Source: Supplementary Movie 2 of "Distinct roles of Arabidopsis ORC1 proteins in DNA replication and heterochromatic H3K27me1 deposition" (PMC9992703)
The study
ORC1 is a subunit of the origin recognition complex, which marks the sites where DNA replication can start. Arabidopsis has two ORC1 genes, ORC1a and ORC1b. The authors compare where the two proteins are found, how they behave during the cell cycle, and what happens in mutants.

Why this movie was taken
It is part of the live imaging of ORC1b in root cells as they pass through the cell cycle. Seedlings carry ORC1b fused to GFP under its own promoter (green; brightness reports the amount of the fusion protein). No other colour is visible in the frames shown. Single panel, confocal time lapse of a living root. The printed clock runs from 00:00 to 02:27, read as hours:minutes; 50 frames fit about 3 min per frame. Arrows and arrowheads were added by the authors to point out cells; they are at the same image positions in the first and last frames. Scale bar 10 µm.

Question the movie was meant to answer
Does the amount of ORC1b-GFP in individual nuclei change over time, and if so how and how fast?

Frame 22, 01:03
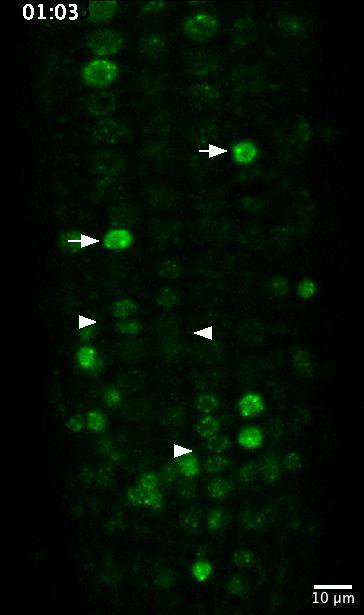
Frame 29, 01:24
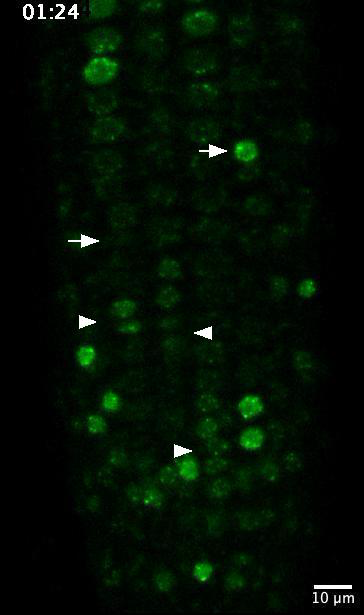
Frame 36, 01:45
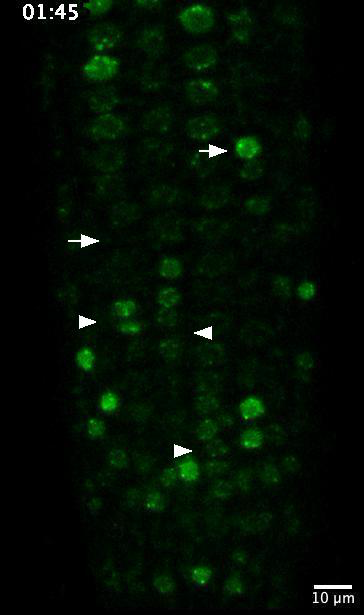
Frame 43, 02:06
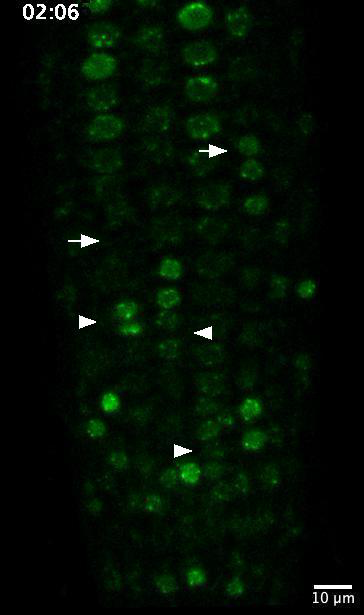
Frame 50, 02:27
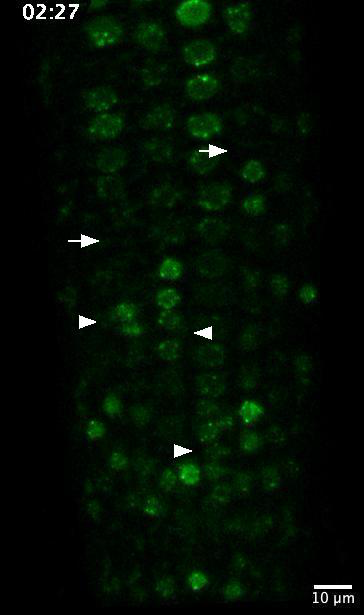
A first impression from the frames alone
ORC1b loses its spotted pattern and becomes smooth as a nucleus begins to clear. In the frames, loaded nuclei show bright spots and often a darker, probably nucleolar, centre. During clearance the remaining ORC1b looks like an even, smooth disc: the outer-file nucleus is grainy at 01:45 and smooth at 01:51-01:57, the large nucleus is spotted until about 02:00 and even at 02:06-02:09, and the first arrowed nucleus is a plain oval at 01:15. Neighbours keep their spots in the same frames, which argues against blur of the whole field. Inference: ORC1b may leave chromatin before or while it is destroyed, so that release, and not only ubiquitination, could be a controlled step. Alternatives are that the bound pool is destroyed first, that S-phase chromatin disperses, or that noise hides texture in dim nuclei.

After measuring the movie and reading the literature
Replication-origin protein turns smooth as nuclei lose it
In 4 of 5 nuclei examined in one living Arabidopsis root, the spotted pattern of the replication-origin protein ORC1b faded somewhat faster than its total amount, so the last of the protein looked smooth; whether it had let go of the DNA is untested.

ORC1b marks replication origins in G1 and is destroyed as cells enter S phase. The paper follows total ORC1b-GFP, which disappears in about half an hour. The first reader saw the spotted pattern disappear first and suggested that ORC1b lets go of chromatin before it is destroyed. No test of chromatin binding is possible in this movie, and the one available test of redistribution failed, so that interpretation is open.

The smoothing itself is seen in 4 of the 5 named nuclei, all in one root. Contrast shared by consecutive frames, which random noise cannot create, falls about two- to four-fold as they clear. The large nucleus is the best case: at 88% of its signal its spot index is 0.54 of baseline, with its edge unchanged at onset and spotted nuclei above and below. Artificial dimming keeps the pattern. The fifth nucleus has not cleared when the movie ends and is not confirmed. A sixth looks smooth but has too short a baseline to count.

The order is weaker than it looks. Half-loss of pattern precedes half-loss of signal by 3-9 min, but ordinary drift of pattern in stable nuclei would give as large a lead in 11-21% of windows. With a measure free of any template, leads are 2.7, 3.6, 2.8 and 8.2 min; stable nuclei match these in 11, 3, 7 and 1% of windows, and none of 12 does so on its median. The four agree in direction, but only the large nucleus is convincing alone. Several stable nuclei are smooth as well, so a smooth nucleus is not necessarily about to clear.

The likeliest reading, by inference, is that concentrated ORC1b is lost faster than evenly spread ORC1b. Release would predict dark areas brightening while total signal holds. The large nucleus does this briefly, but so do 4 of 12 stable nuclei. Destruction of the concentrated pool in place, or rearranged chromatin, fits as well.

The paper describes static spotted and even classes (Fig. 1) and total loss (Fig. 2f), not this change, in what I examined. Its own example pair in Fig. 2f stays grainy well into the decline, against a general rule, and the drug images in Fig. 3b do not decide. In human cells, ORC1 release at S entry linked to degradation is already known biochemically (PMC10366126). What remains new is a modest live description in four plant nuclei. Z-stacks with a PCNA or histone marker and photobleaching recovery, with proteasome and with neddylation block, would decide.

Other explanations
1. Concentrated pool destroyed in place first, no release (about 30%): A1-A3 show bright and dark pixels declining together with the total; fits at least as well as release. 
2. Chromatin rearranges or moves at S entry while ORC1b stays bound (about 15%): spots and holes fade together; no DNA marker, untested. 
3. Measurement: focus, motion, single optical plane, compression, template drift (about 25%): drift alone gives equal template leads in 11-21% of control windows, and edges widen below about 40% signal. Against: template-free leads, dimming simulation, stable edges at onset in A2 and A4, spotted neighbours. 
4. Display clipping: A1 partly clipped before f17, none of note after; not a cause in A2-A4. 
5. Smoothness is an ordinary state, not a clearing stage: stable C108,402 (0.040) and C95,427 (0.045) are as smooth, so smoothness is not diagnostic; A2 and A4 do change from spotted to smooth.
(Rivals 1-2 share the 60% in which the unequal fading is real; percentages are rough judgements.)

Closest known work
Nearest, opened: PMC10366126: human ORC1 is released from chromatin at S entry, with IDR phosphorylation regulating release and degradation. Same: loss of chromatin-bound ORC1 linked to degradation. Different: synchronised human cells, fractionation, no live spatial pattern. Left as new: only the live plant description, that pattern contrast fades at or slightly before total ORC1b-GFP in 4 nuclei. 
PMC11077064 (opened): fly Orc1 IDR tethers ORC and CDKs regulate it; no clearance pattern in passages read. 
PMC4987141 (opened): cites Kara 2015, human ORC1 punctate in early G1, on late-replicating regions in late G1, degraded at G1-S. 
PMC4945867 (opened): Arabidopsis PCNA whole/dotted/speckled sequence; the marker missing here. 
PMC8081180 (opened): Chlamydomonas ORC1, time-lapse not possible. 
PMC9992703 (source, opened): total loss only. Mendez 2002 and Kara 2015 not read.

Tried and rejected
Band-pass contrast with centroid tracking mixed nuclear edges into A2 and did not show a fall in A1 (0.07-0.10 throughout) or A3; replaced by correlation tracking, eroded mask and dome removal. Template leads taken at face value: withdrawn as individual evidence after the control null. The A4 plateau as evidence for release: withdrawn, since 4 of 12 stable nuclei show the like. Dim or drifting controls were poor for the template (nb below A2 median 0.49; C95,427 below 0.5 in 28%, C170,266 in 17% of windows). A5 dropped; sixth nucleus inconclusive. Fig. 3b drug comparison: not decisive. Fig. 2f judged by eye only.

